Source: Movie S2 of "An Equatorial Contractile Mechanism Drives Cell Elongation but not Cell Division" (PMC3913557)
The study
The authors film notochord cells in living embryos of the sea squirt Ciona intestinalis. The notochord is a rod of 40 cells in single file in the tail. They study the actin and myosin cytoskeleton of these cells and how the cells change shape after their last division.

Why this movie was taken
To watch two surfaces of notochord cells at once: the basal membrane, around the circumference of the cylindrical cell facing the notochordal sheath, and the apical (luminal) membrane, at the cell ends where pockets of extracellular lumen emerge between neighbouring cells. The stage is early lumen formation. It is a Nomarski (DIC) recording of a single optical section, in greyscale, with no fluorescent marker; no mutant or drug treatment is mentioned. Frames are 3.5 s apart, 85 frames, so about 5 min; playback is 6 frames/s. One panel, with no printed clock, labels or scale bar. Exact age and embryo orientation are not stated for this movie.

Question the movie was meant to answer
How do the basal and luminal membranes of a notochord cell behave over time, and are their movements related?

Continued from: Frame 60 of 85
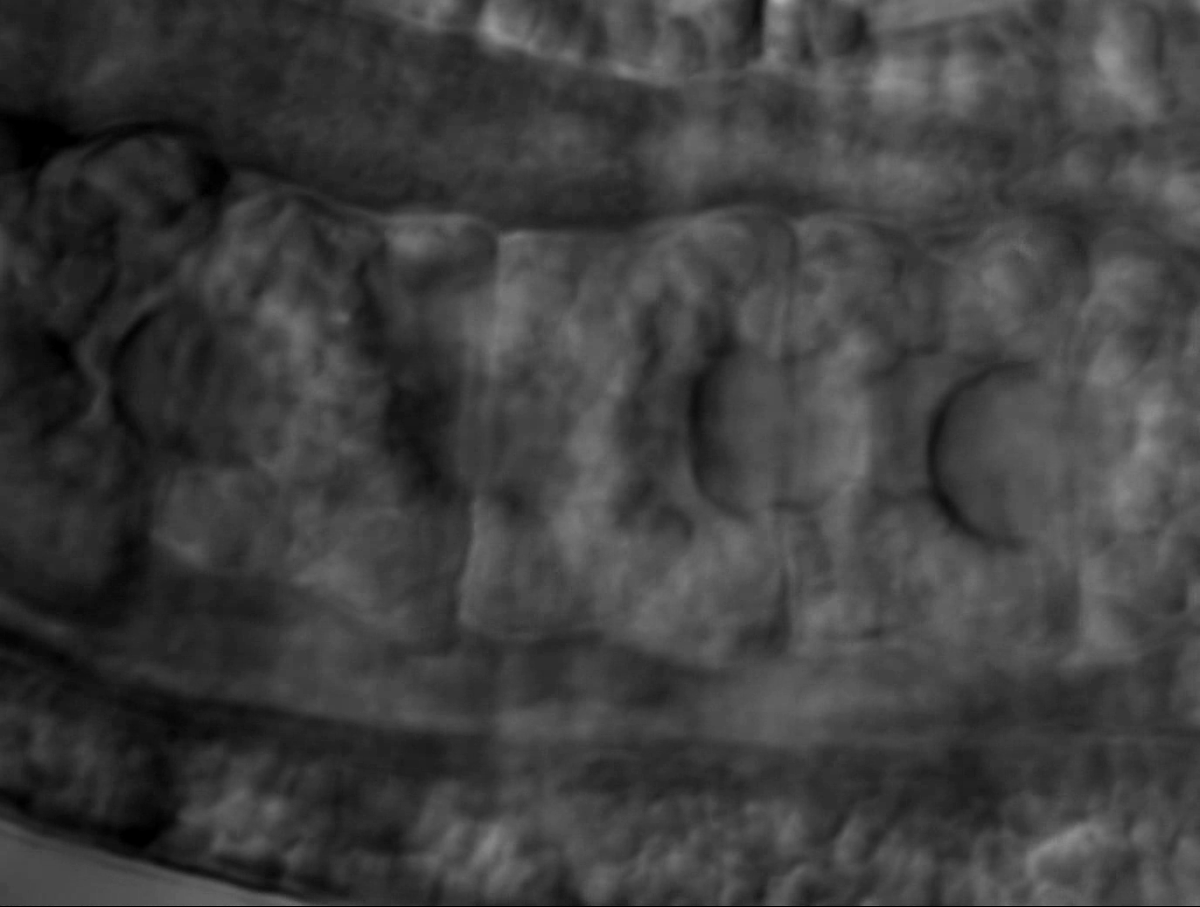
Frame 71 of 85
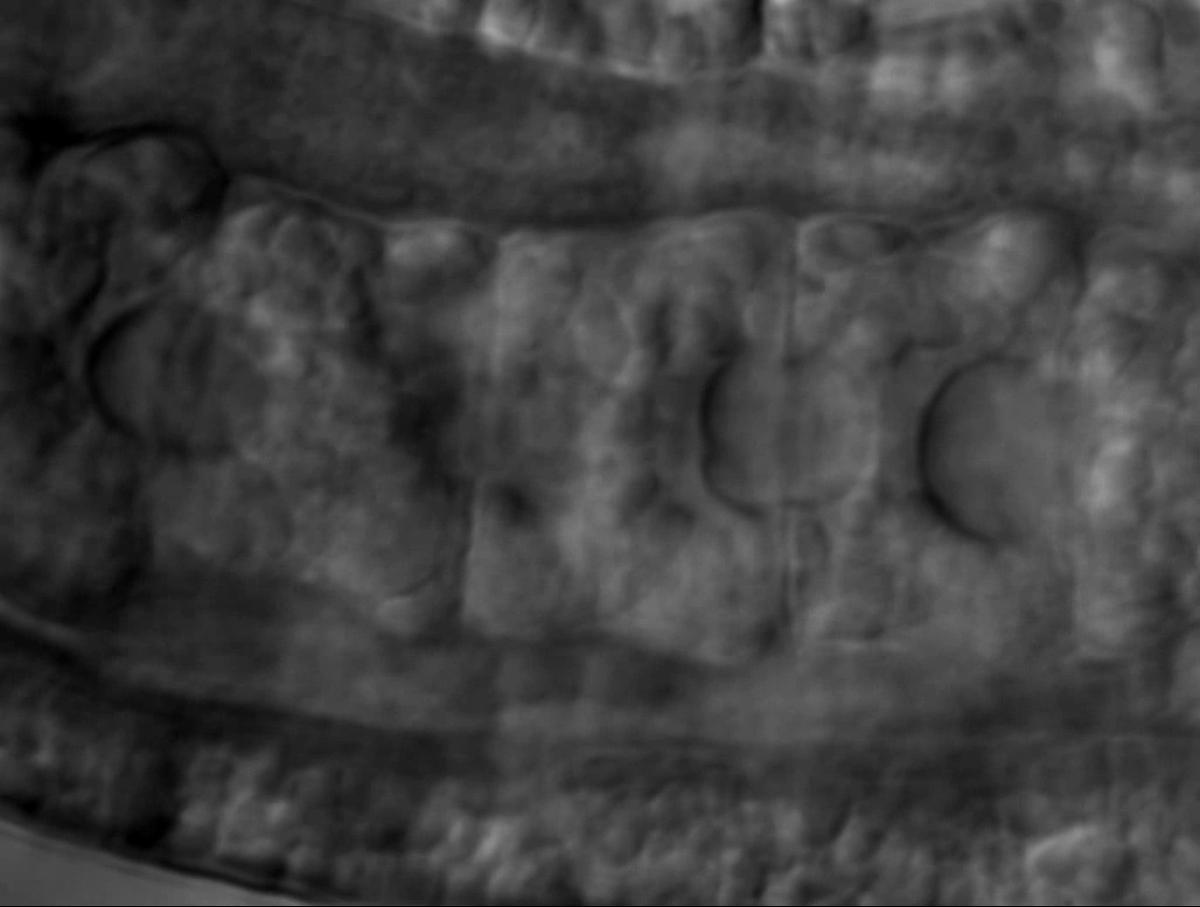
The luminal membranes now move fast enough to reshape a cell. The cell between the two large lumens thins clearly at its centre over 38 s as both facing walls advance into it, while its junctions with its neighbours shift much less. Both lumens keep or lose width, because their outer walls follow: the middle cell's luminal wall turns back toward its junction, and the cell on the far side pushes its luminal face toward its own junction even farther. Near the darker end, another lumen slides away from the middle of the row, both walls together, while the nearby sheath edge stays put. Fluid is therefore probably being moved across junctions by unequal cell pressure or cortical tension rather than simply added, although a change in optical section could contribute.

The thinning cell gathers several basal lobes into one smooth dome near its far junction, while a flatter lobe forms at its other corner. Cytoplasm displaced from its centre could fill them. The middle cell does the reverse: as its luminal wall swells back toward the junction, its basal margins begin to sink. Elsewhere, the middle cell's neighbour toward the darker end pushes out a small basal corner lobe beside their shared boundary, without a matching luminal bleb.

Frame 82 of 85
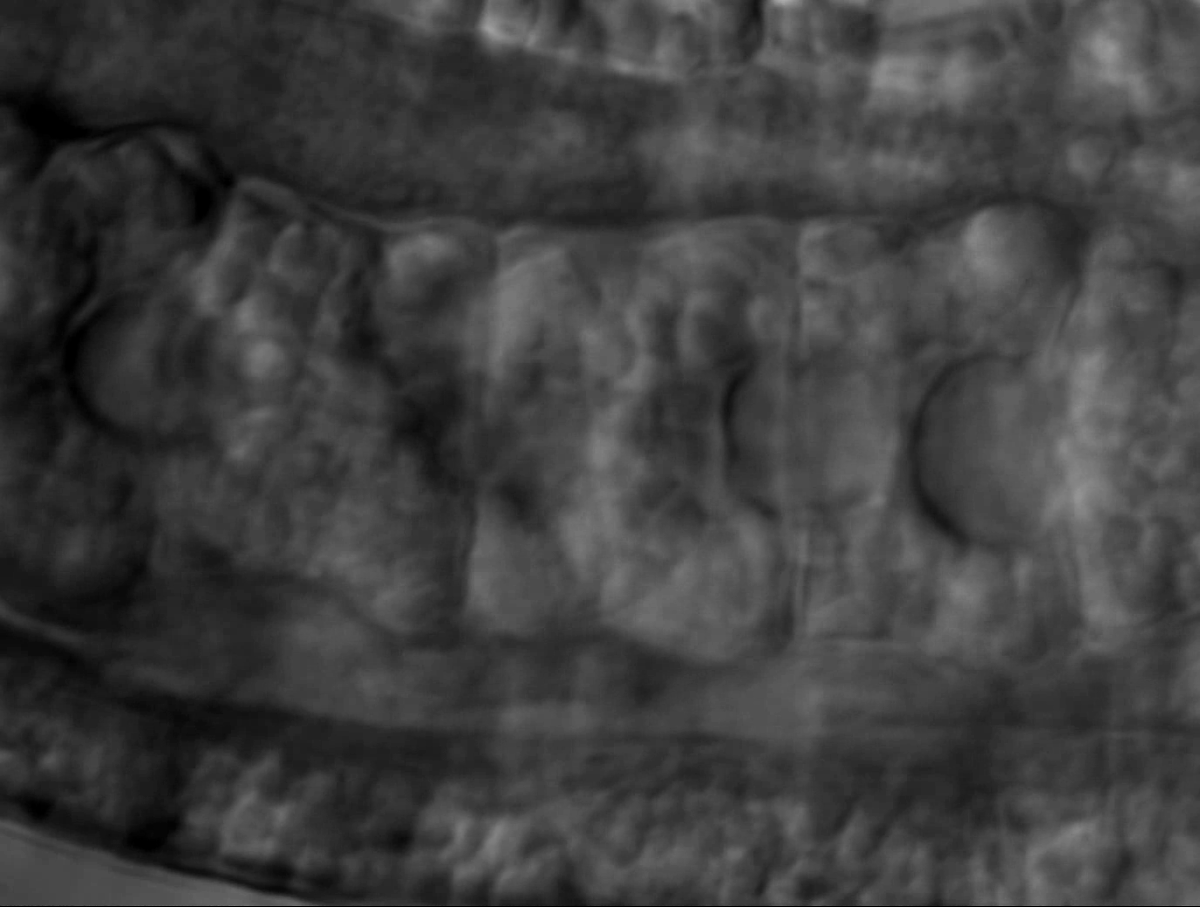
The luminal membranes keep moving and reshape one cell strongly: the cell between the two large lumens becomes only a narrow bridge of cytoplasm at its centre. It loses more than half its remaining thickness there over 38 s, mostly in the first 25 s or so, while its junctions hardly move. The middle cell's luminal wall advances toward the junction about as far as the opposite wall moves away from it, so that lumen shifts into the thinning cell with no net widening. The large lumen on the other side does the same in mirror image, as its far wall is carried almost to its junction. Unequal cortical tension, or fluid pressure redistributing against it, could drive this.

As its centre narrows, the thinning cell's basal dome becomes rounder and a lobe swells at its opposite basal side. In the middle cell, by contrast, the second bulge sinks while the luminal wall swells outward. These opposite pairings strengthen the case for cytoplasm being displaced between the two surfaces, although a focus change may exaggerate some edges.

Elsewhere, the small corner lobe on the middle cell's neighbour loses its crease and becomes one smooth lobe that draws slightly away from the sheath, probably a bleb being absorbed. Near the darker end, the lumen slides farther outward.

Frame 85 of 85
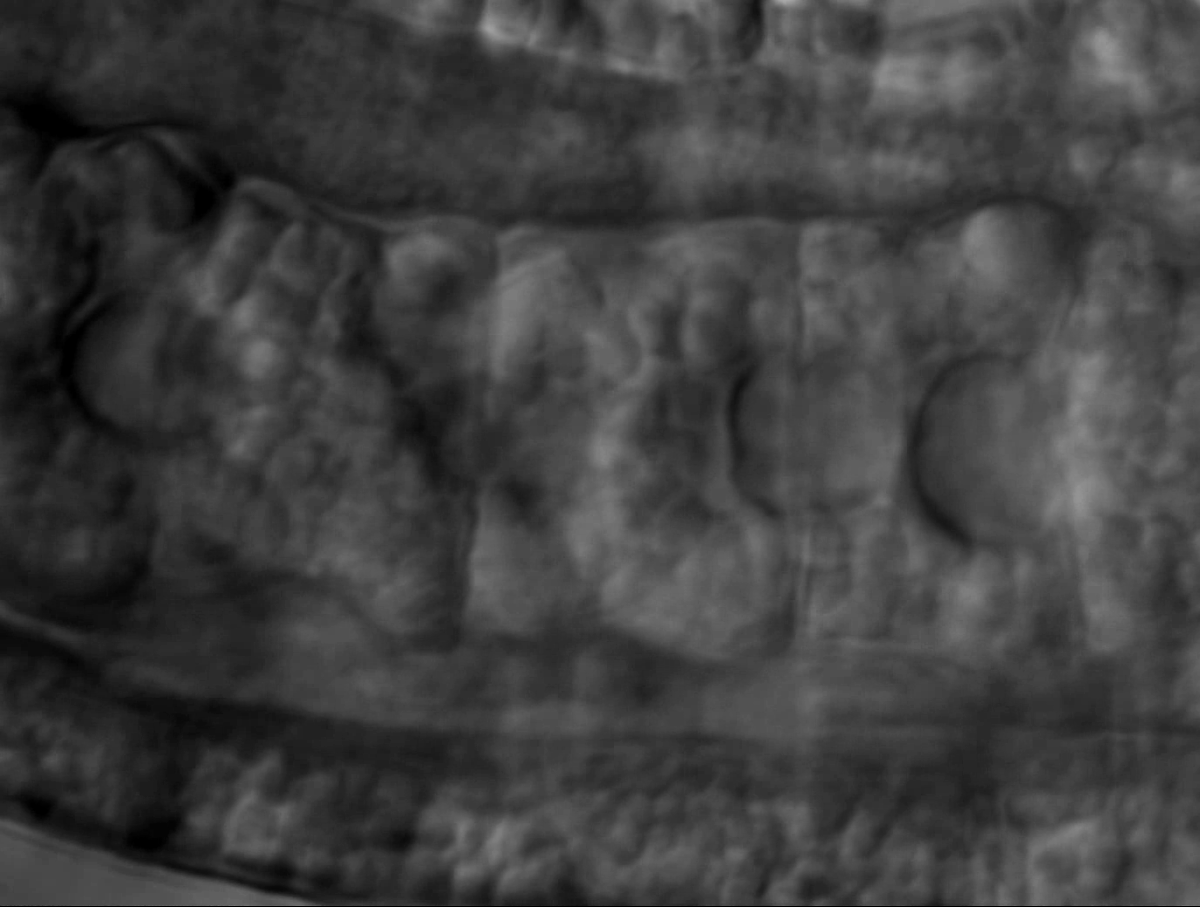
The lumen between the middle cell and the thinning cell keeps shifting, but only slightly over these last 10 s. The middle cell's luminal wall edges toward the junction while the opposite wall leans a little further into the thinning cell, whose central cytoplasmic bridge narrows again. The junction and the next lumen's near wall stay almost still, so this is local movement of the luminal membranes, not drift of the row. The bridge still separates the lumens; they have not joined.

The thinning cell keeps its rounded basal dome, and the middle cell's second bulge remains as a low swelling, with no clear new protrusion or withdrawal.

Across the movie, basal membranes bulge within seconds and recover over tens of seconds or longer, whereas luminal membranes move smoothly without blebbing. Their cortices are therefore probably regulated differently. Yet the two surfaces are related: in the middle cell the luminal wall sank inward while the basal surface stood out, then returned as it sank, and the thinning cell swelled basally as its centre was squeezed. Displaced cytoplasm is the simplest link, but this is one slow cycle, not a match for every bleb, and one optical section cannot measure cell volume.

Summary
Each notochord cell presses its basal surface against the sheath and encloses fluid at its end faces, so internal pressure works against two actomyosin-backed surfaces. From the start, separate lumens indent the cells. By about 38 s the middle cell had filled a basal corner into a smooth bulge. The corner straight across from it drew slowly inward for about a minute, then sprang out within about 10 s. Between about 130 and 245 s, neighbouring cells formed and absorbed corner lobes out of step, as blebs would if the cortex failed locally and was rebuilt. The companion actin recording (Movie S1) shows this sequence: a bleb appears within one 20 s step, gains actin and flattens in about a minute or more. Some bulges here lasted minutes.

The luminal walls stayed smooth and moved more slowly. Lumens slid across their junctions rather than swelling. The middle cell's luminal wall sank inward until about 190 s, then returned past its starting position. From about 170 s, two lumens pressed into the cell between them, which thinned to a narrow bridge by 294 s while its far basal corner swelled into a dome. The lumens did not join. Unequal pressure or cortical tension probably drives this, but DIC shows neither.

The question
The first half is clear: basal membranes bulge fast and recover locally (frames 12, 27, 38, 49), while luminal membranes move smoothly without blebbing.

The movements are related, but slowly and not bleb by bleb. In the middle cell, the luminal wall starts sinking inward as the second basal bulge rises (frames 19–27). Both reach their extremes at about frames 53–56: the wall has moved by about a tenth of the lumen's width, and the cell is about 3% taller than before the bulge rose. Both then reverse to the end. The thinning cell fits the same rule, since its basal dome grows as its luminal walls are pushed in. Both fit cytoplasm displaced between surfaces at nearly constant volume. However, this is a single slow cycle, the first bulge had no clear luminal counterpart, the row outline toward the darker end changes partly in parallel, and one optical section cannot establish cause or volume.

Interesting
1. The lumens slide along the row at nearly constant or falling width. The one between the middle and thinning cells moved toward the middle cell, then back; the next one slid steadily into the thinning cell; the one near the darker end slid away. Neighbouring cells may compete in pressure or tension. Confidence: high for the shifts in this plane, low for the cause. Test: time-lapse lumen volumes with a myosin reporter, and cut one apical cortex by laser.

2. Clear basal bulges cluster at cell corners, often beside lumen-bearing junctions. An equatorial actomyosin ring could stiffen mid-cell and leave the corners weak. In other Ciona embryos, parts of this ring detach and pull basal membrane toward the lumen, and the membrane blebs instead when its link to the ring is lost (preprint, PMC13042197); nothing here shows the ring. Confidence: moderate for the pattern, low for the cause. Test: image actin, myosin and membrane together, and inhibit myosin locally.

3. The central bridge survives extreme thinning without the lumens joining. Its two luminal cortices may resist rupture, or the cell may be thicker outside this section. Confidence: high that they stay separate in this plane, low for the mechanism. Test: three-dimensional membrane imaging through later lumen fusion, with targeted ablation of the bridge.

